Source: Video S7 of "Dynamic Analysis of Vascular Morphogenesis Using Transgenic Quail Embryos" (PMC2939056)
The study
The authors made transgenic Tg(tie1:H2B-eYFP) quail, in which endothelial cell nuclei are fluorescent, and filmed living embryos in whole-embryo culture to follow how the first blood vessels form.

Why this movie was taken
It follows endothelial nuclei in the walls of the paired, forming dorsal aortae, in an unperturbed embryo seen from the ventral side. There is one panel. Colour codes depth, not different markers: red is ventral, blue is dorsal; the caption calls the ventral aortic surface purple. The purple and blue layers are 40-80 µm apart (printed as "mm", presumably µm). Each image is a moving projection of 4 time points: the current position is bright, past positions are dimmer, so a nucleus can have a faint trail. Images are in a somite-attached frame of reference. The caption gives 19 frames over 2.5 h (about 8 min apart); this file has 15. No clock or scale bar is visible; the transgenic line, exact stage and head-tail orientation are not stated.

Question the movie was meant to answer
In which directions, if any, do endothelial cells in the aortic walls move relative to the somites, and does this depend on depth?

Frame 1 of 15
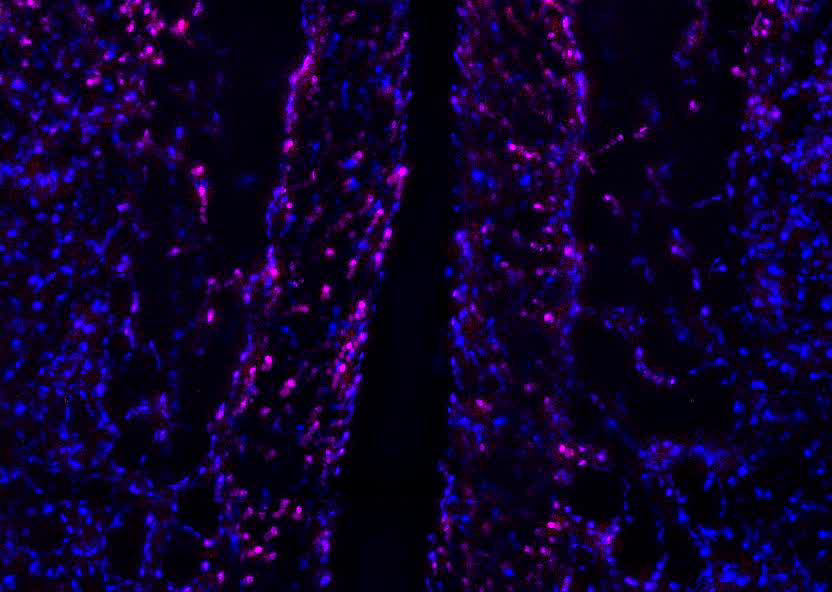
The paired dorsal aortae, the embryo's first great trunk vessels, are being assembled on either side of the midline. Each is a tube of endothelial cells whose nuclei carry tie1-driven H2B-eYFP, so the movie reports where nuclei go, not cell outlines, lumen or blood flow. The two dense bands of nuclei are the aortae. The nearly empty strip between them is the axial territory, which in other bird studies is kept avascular by BMP antagonists from the notochord. Laterally, sparse gaps crossed by short nuclear chains separate the aortae from a broad capillary plexus with avascular islands.

Vessels like these form as angioblasts aggregate in place, then remodel by cell migration, division and, later, flow. Fixing the view to the somites removes bulk tissue drift, so remaining displacement is endothelial movement relative to the somites, and depth coding separates the ventral wall from the dorsal one.

The aortae are already defined, with nuclei lining both edges, but they still join the plexus in places. In one aorta, many ventral nuclei have dim trails along the vessel, mostly on the same side, suggesting shared axial movement. Dorsal nuclei look more compact, hinting at less displacement. Later frames must test this, and whether the direction is headward cannot be judged here.

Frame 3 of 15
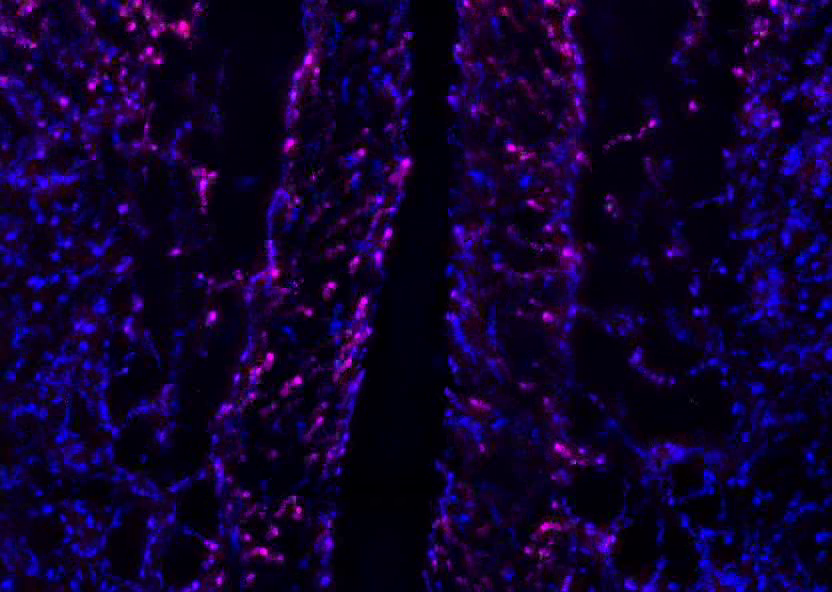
The ventral aortic walls are creeping toward the midline and along the vessel while each tube keeps its overall form. In the aorta with the clearest trails, several ventral nuclei, including a bright one at the medial edge, have moved a short way toward the leading ends of their trails. On average they have gone slightly farther medially than axially. In the opposite aorta, ventral trails run across the vessel because the medial step is about twice the axial one there, so the two aortae are closer to mirror images than to exceptions. This is probably endothelial migration within the wall, but ventral tissue sliding past the somites could also carry cells along. Dorsal nuclei move less, and their drift is still small.

Beside that second aorta, a beaded streak has moved laterally away from the vessel, leaving a gap. It has two bright heads, so I read it as two nuclei migrating in single file, each with its past positions behind it, rather than a static nuclear chain. The midline stays free of endothelial nuclei, so the two aortae remain separate.

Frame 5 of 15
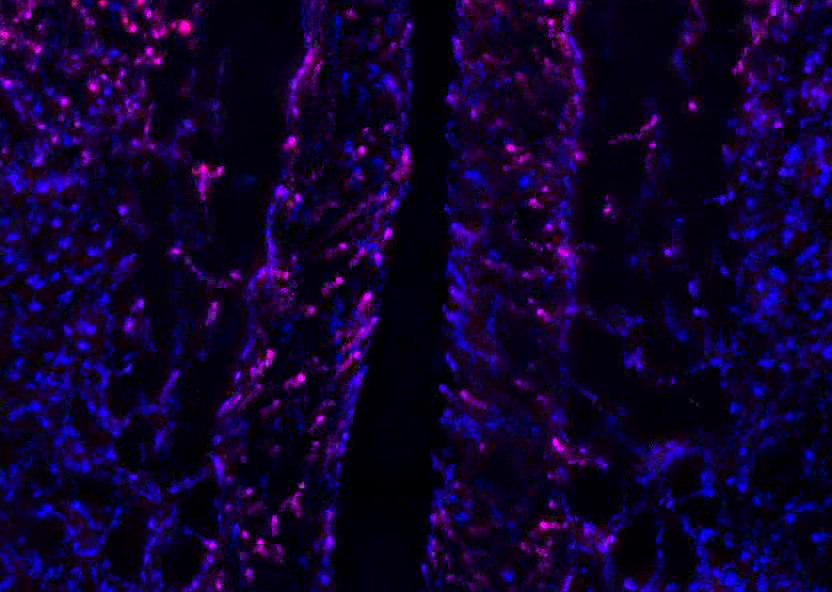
Endothelial cells of both aortae are advancing along the vessel, and the ventral ones also move toward the midline. In the first aorta, trails lengthen from the lateral wall toward the medial edge. In the opposite aorta, nuclei near the medial wall and mid-vessel shift medially and in the same axial direction, the mirror image of the first. A shared cue, or ventral tissue converging and carrying cells along, could each explain the symmetry. Dorsal nuclei advance axially about as far as ventral ones but take smaller medial steps, almost none in the first aorta. Depth therefore seems to set the direction of movement more than whether cells move, although smearing limits the smallest displacements.

Between the first aorta and its plexus, a nucleus has left the aortic side and nearly closed the gap to a stationary nucleus. It is probably migrating along a thin endothelial bridge, but nuclei alone cannot show a junction or lumen. Beside the other aorta, the leader of the laterally moving file has almost stopped while its follower closes on it, and a third nucleus moves axially to join them. Such excursions are uneven in pace and may draw cells into a small cluster.

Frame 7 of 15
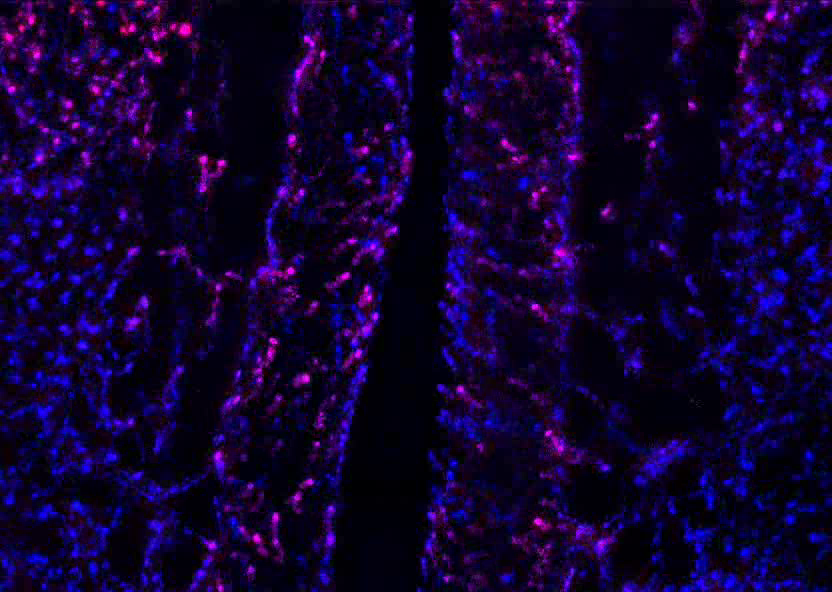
Endothelial cells in the ventral aortic walls keep converging toward the midline while advancing along the vessel. In the first aorta, several ventral nuclei take short axial or axial-medial steps, and in the opposite aorta nuclei from mid-vessel to the lateral side shift in the mirror-image direction. Pace varies between neighbours, which probably reflects individual migration on top of any tissue sliding. Dorsal nuclei again drift along the vessel at much the same rate but gain little medially, so the depth difference lies mainly in the medial component. As the medial walls approach each other, the avascular midline has begun to narrow.

Beside the first aorta, a nucleus from an adjacent strand has moved axially to meet the bridge. At the bridge's far end, the migrating nucleus has reached the one that was stationary, and a leading nucleus with a trail now continues toward the plexus. Either the migrant has passed the resident or the resident has moved on. Beside the other aorta, the leading nucleus is still paused and its follower has nearly caught up. The trail behind them shortens as older positions drop out, and the third nucleus now lies close by.

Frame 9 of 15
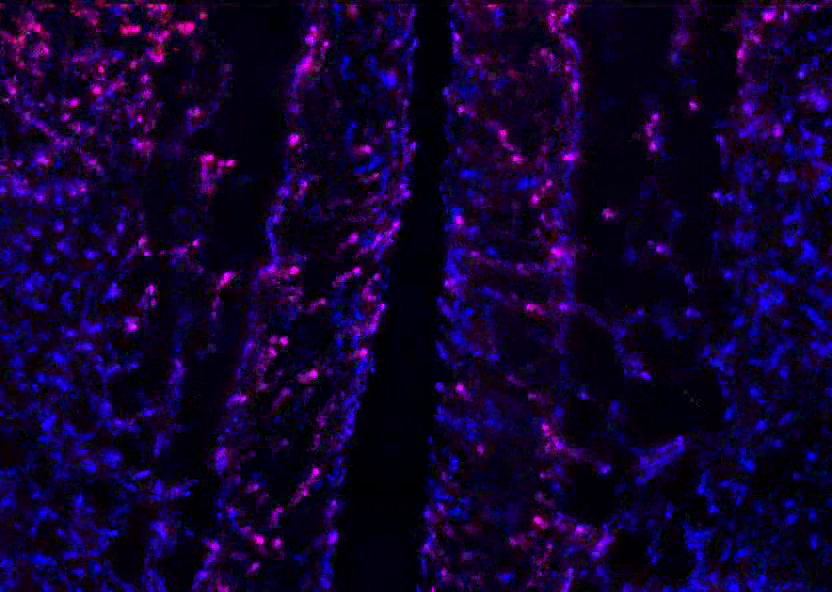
Ventral aortic endothelial cells keep advancing along the vessel and toward the midline, at individual speeds. In the first aorta, one nucleus steps steadily in this direction with another in file behind it, while nuclei nearer the lateral wall shift mainly medially. In the opposite aorta, nuclei at mid-vessel and the lateral wall take mirror-image steps. Dorsal nuclei, most clearly along the medial walls, share the axial drift with only a small medial component. The lateral plexuses drift the opposite way along the axis, so the aortic advance is not a leftover shift of the whole image. It is instead a shear between the aortae and neighbouring tissue. Sliding of the ventral wall beneath the aortae remains possible.

The bridge beside the first aorta has lost its middle segment. The nucleus that arrived from the adjacent strand now sits with another at the aortic end, and a separate group lies toward the plexus. Much of the bridge was probably one cell's path, with old positions now dropping out, rather than a connection being built. Farther along, a dorsal arc joining this aorta to the plexus has also faded near the vessel. Cells may be leaving it, but thinning nuclei or loss of focus cannot establish vessel pruning.

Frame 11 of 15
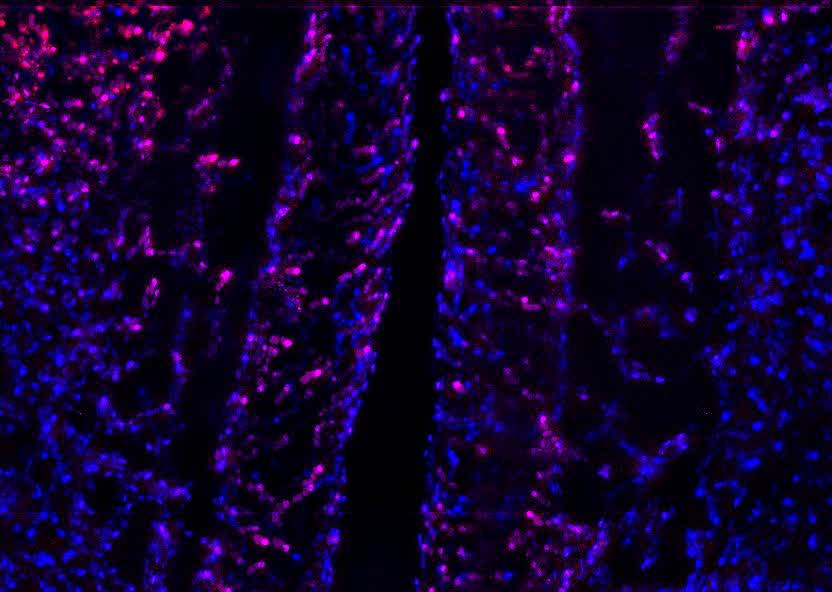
Ventral endothelial cells in both aortae continue along the vessel and toward the midline, while dorsal cells advance along the vessel with little medial movement. In the first aorta, ventral nuclei now show rows of near-parallel oblique trails running toward the medial wall, and in the opposite aorta a lateral ventral nucleus takes a short mirror-image step. Dorsal nuclei keep pace axially but shift medially far less, and this holds in a sharper frame, so image smearing alone is a less likely cause of the depth difference. One reading is that each wall turns as it advances, its floor swinging toward the midline faster than its roof. The many nuclei that seem newly visible probably reflect the sharpening, not new cells or reporter expression.

Not every endothelial cell follows the medial bias. Beside the second aorta, a nucleus at the tip of a beaded strand edges laterally into an avascular gap, mostly late in this interval. It is probably migrating, possibly as part of a sprout. Opposing directions in nearby tissue favour locally guided movement over uniform sliding, though sliding of the ventral aortic wall could still contribute.

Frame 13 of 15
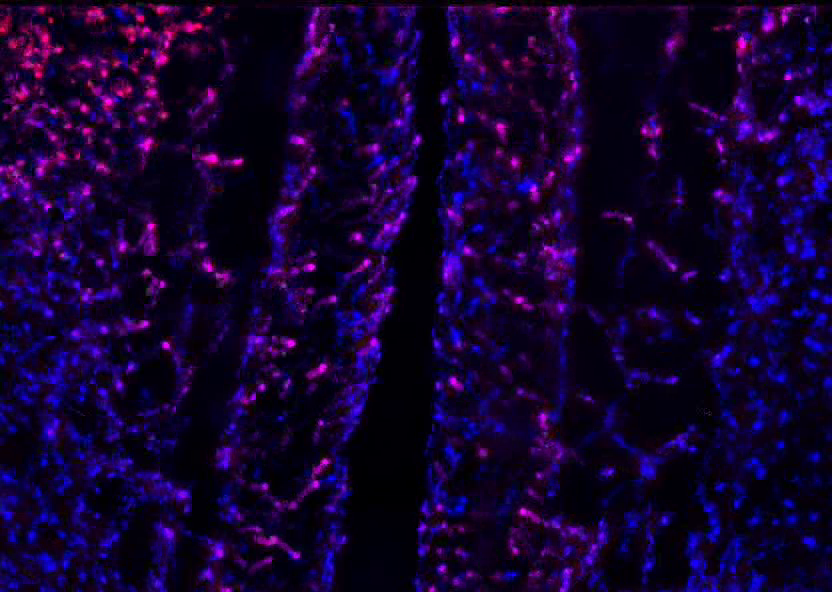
Ventral aortic endothelial cells keep to their axial-medial course, but cells between the aortae and the plexus follow local paths. In the first aorta, a leading nucleus climbs the oblique file a short way toward the medial wall, and a nucleus in the opposite aorta takes a small mirror-image step. One nearby ventral nucleus in the first aorta breaks the pattern: it moves medially but backward along the vessel, mostly early in the interval, then nearly stops. In the ventral wall the medial bias is now stronger than the axial one. Dorsal nuclei show the reverse, drifting along the vessel with little net movement toward the midline, though this frame is soft for small steps.

Beside the first aorta, a nucleus follows the curved rim of an avascular island, forward and away from the aorta. Beside the other, nuclei in at least two short strands advance laterally, including the earlier strand-tip cell, and a third nucleus that had lain still near the aorta also moves off laterally. These cells are probably migrating along existing or forming endothelial cords. Such divergent routes are hard to explain by uniform tissue sliding, but nuclei alone cannot reveal sprout tips or new junctions.

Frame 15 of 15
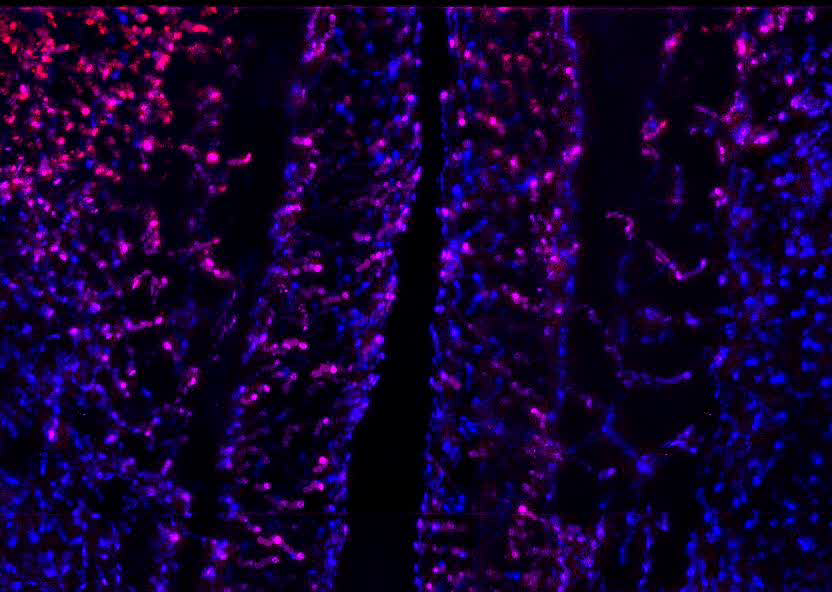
The ventral aortic walls are still converging on the midline, and the medial component is now at its strongest. In the first aorta, many ventral nuclei lead short, nearly transverse trails toward the medial wall, and mirror-image trails persist in the opposite aorta. The leader of the oblique file has almost paused. Dorsal nuclei keep moving along the vessel with hardly any medial drift, so the two layers now travel in clearly different directions relative to the somites.

Outside the aortae, cells probably migrate along local endothelial cords. Beside the second aorta, one nucleus moves laterally and then turns forward along an avascular gap while another closes in behind it, so together they trace a hook. A third, nearer the aorta, turns backward after its lateral run, and the earlier strand-tip cell continues laterally. Beside the first, two plexus-side nuclei move medially, toward the aorta. Such turns favour active guidance there; within the ventral wall, migration and local sliding remain unresolved.

The avascular strip is now only about half its original width at its narrower end and roughly three-quarters at its wider end, with both medial walls shifting inward. In birds the paired aortae move toward the ventral midline and later fuse (PMC7717972). This convergence may contribute, but here the midline stays clear.

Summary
Two dorsal aortae form as tubes of endothelial cells flanking an avascular midline, with lateral plexuses beside them. In this movie, both walls of each aorta advanced along the vessel at similar average rates, but the ventral wall also moved toward the midline. Times below assume about 8 min per frame. The file's 15 frames may be fewer than the caption's 19 because each image pools four time points. Ventral nuclei already had a medial as well as an axial bias between frames 1 and 3. By frame 5 (about 30 min) their oblique paths were clear, in mirror image on the two sides. This persisted at frame 9 (about 65 min), formed rows of parallel tracks in frame 11 (about 80 min), and became more nearly transverse in the first aorta by frame 15 (about 110 min). Dorsal nuclei drifted mainly axially. Neighbours differed in pace and some cells in lateral strands took other routes, so local migration probably contributes, but sliding of the ventral wall remains possible. The avascular midline narrowed progressively, yet the aortae stayed separate. Nuclei alone reveal neither lumens, junctions nor flow.

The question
Largely answered for direction, not for mechanism. Relative to the somites, endothelial cells in both aortae move along the vessel in the same direction at all depths, and ventral cells move medially as well. The medial step grows steadily from the most dorsal to the most ventral nuclei, by roughly five-fold or more. The axial step shows no consistent dependence on depth. Depth therefore changes the direction of movement rather than simply switching it on. Frames 9, 11 and 15 show this best. It would fit a wall that turns as it advances, its floor swinging medially faster than its roof, but cells were not seen to pass from one surface to the other. The lateral plexuses drifted the opposite way along the axis, so the aortic advance is not a shift of the whole image. Orientation is unstated here. In a companion movie from the study (Video S8), whose caption says cells move toward the heart, both layers move toward the end where the midline narrows. The same geometry here suggests the movement is probably headward. The movie cannot separate migration from tissue sliding.

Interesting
The avascular midline narrows throughout the movie at every level, to about half its starting width at the end that aortic cells approach and to roughly three-quarters at the other end. Both medial walls, including deeper nuclei, move inward. This could be an early step toward aortic fusion, or axial tissue narrowing. I am sure of the narrowing, not its cause. Co-imaging notochord and somites, then altering BMP signalling locally, would test it.

Beside the second aorta, strand cells move laterally against the ventral wall's medial bias. Two nuclei first move away from the aorta in file and gather with a third. Later others leave laterally, and two of them turn, one forward and one backward (frame 15). They may follow endothelial cords or matrix. Confidence in the movements is high, in guidance moderate; labelling membranes and fibronectin, and inhibiting VEGF signalling, would test it.

The plexus beside the first aorta becomes steadily more ventrally depth-coded toward the narrow end of the midline, while the opposite plexus shifts much less. This could be tissue bending or body folding, but embryo tilt or focal drift is equally plausible, so confidence in a biological cause is low. Tracking somite, endoderm and matrix landmarks in three dimensions would separate these.

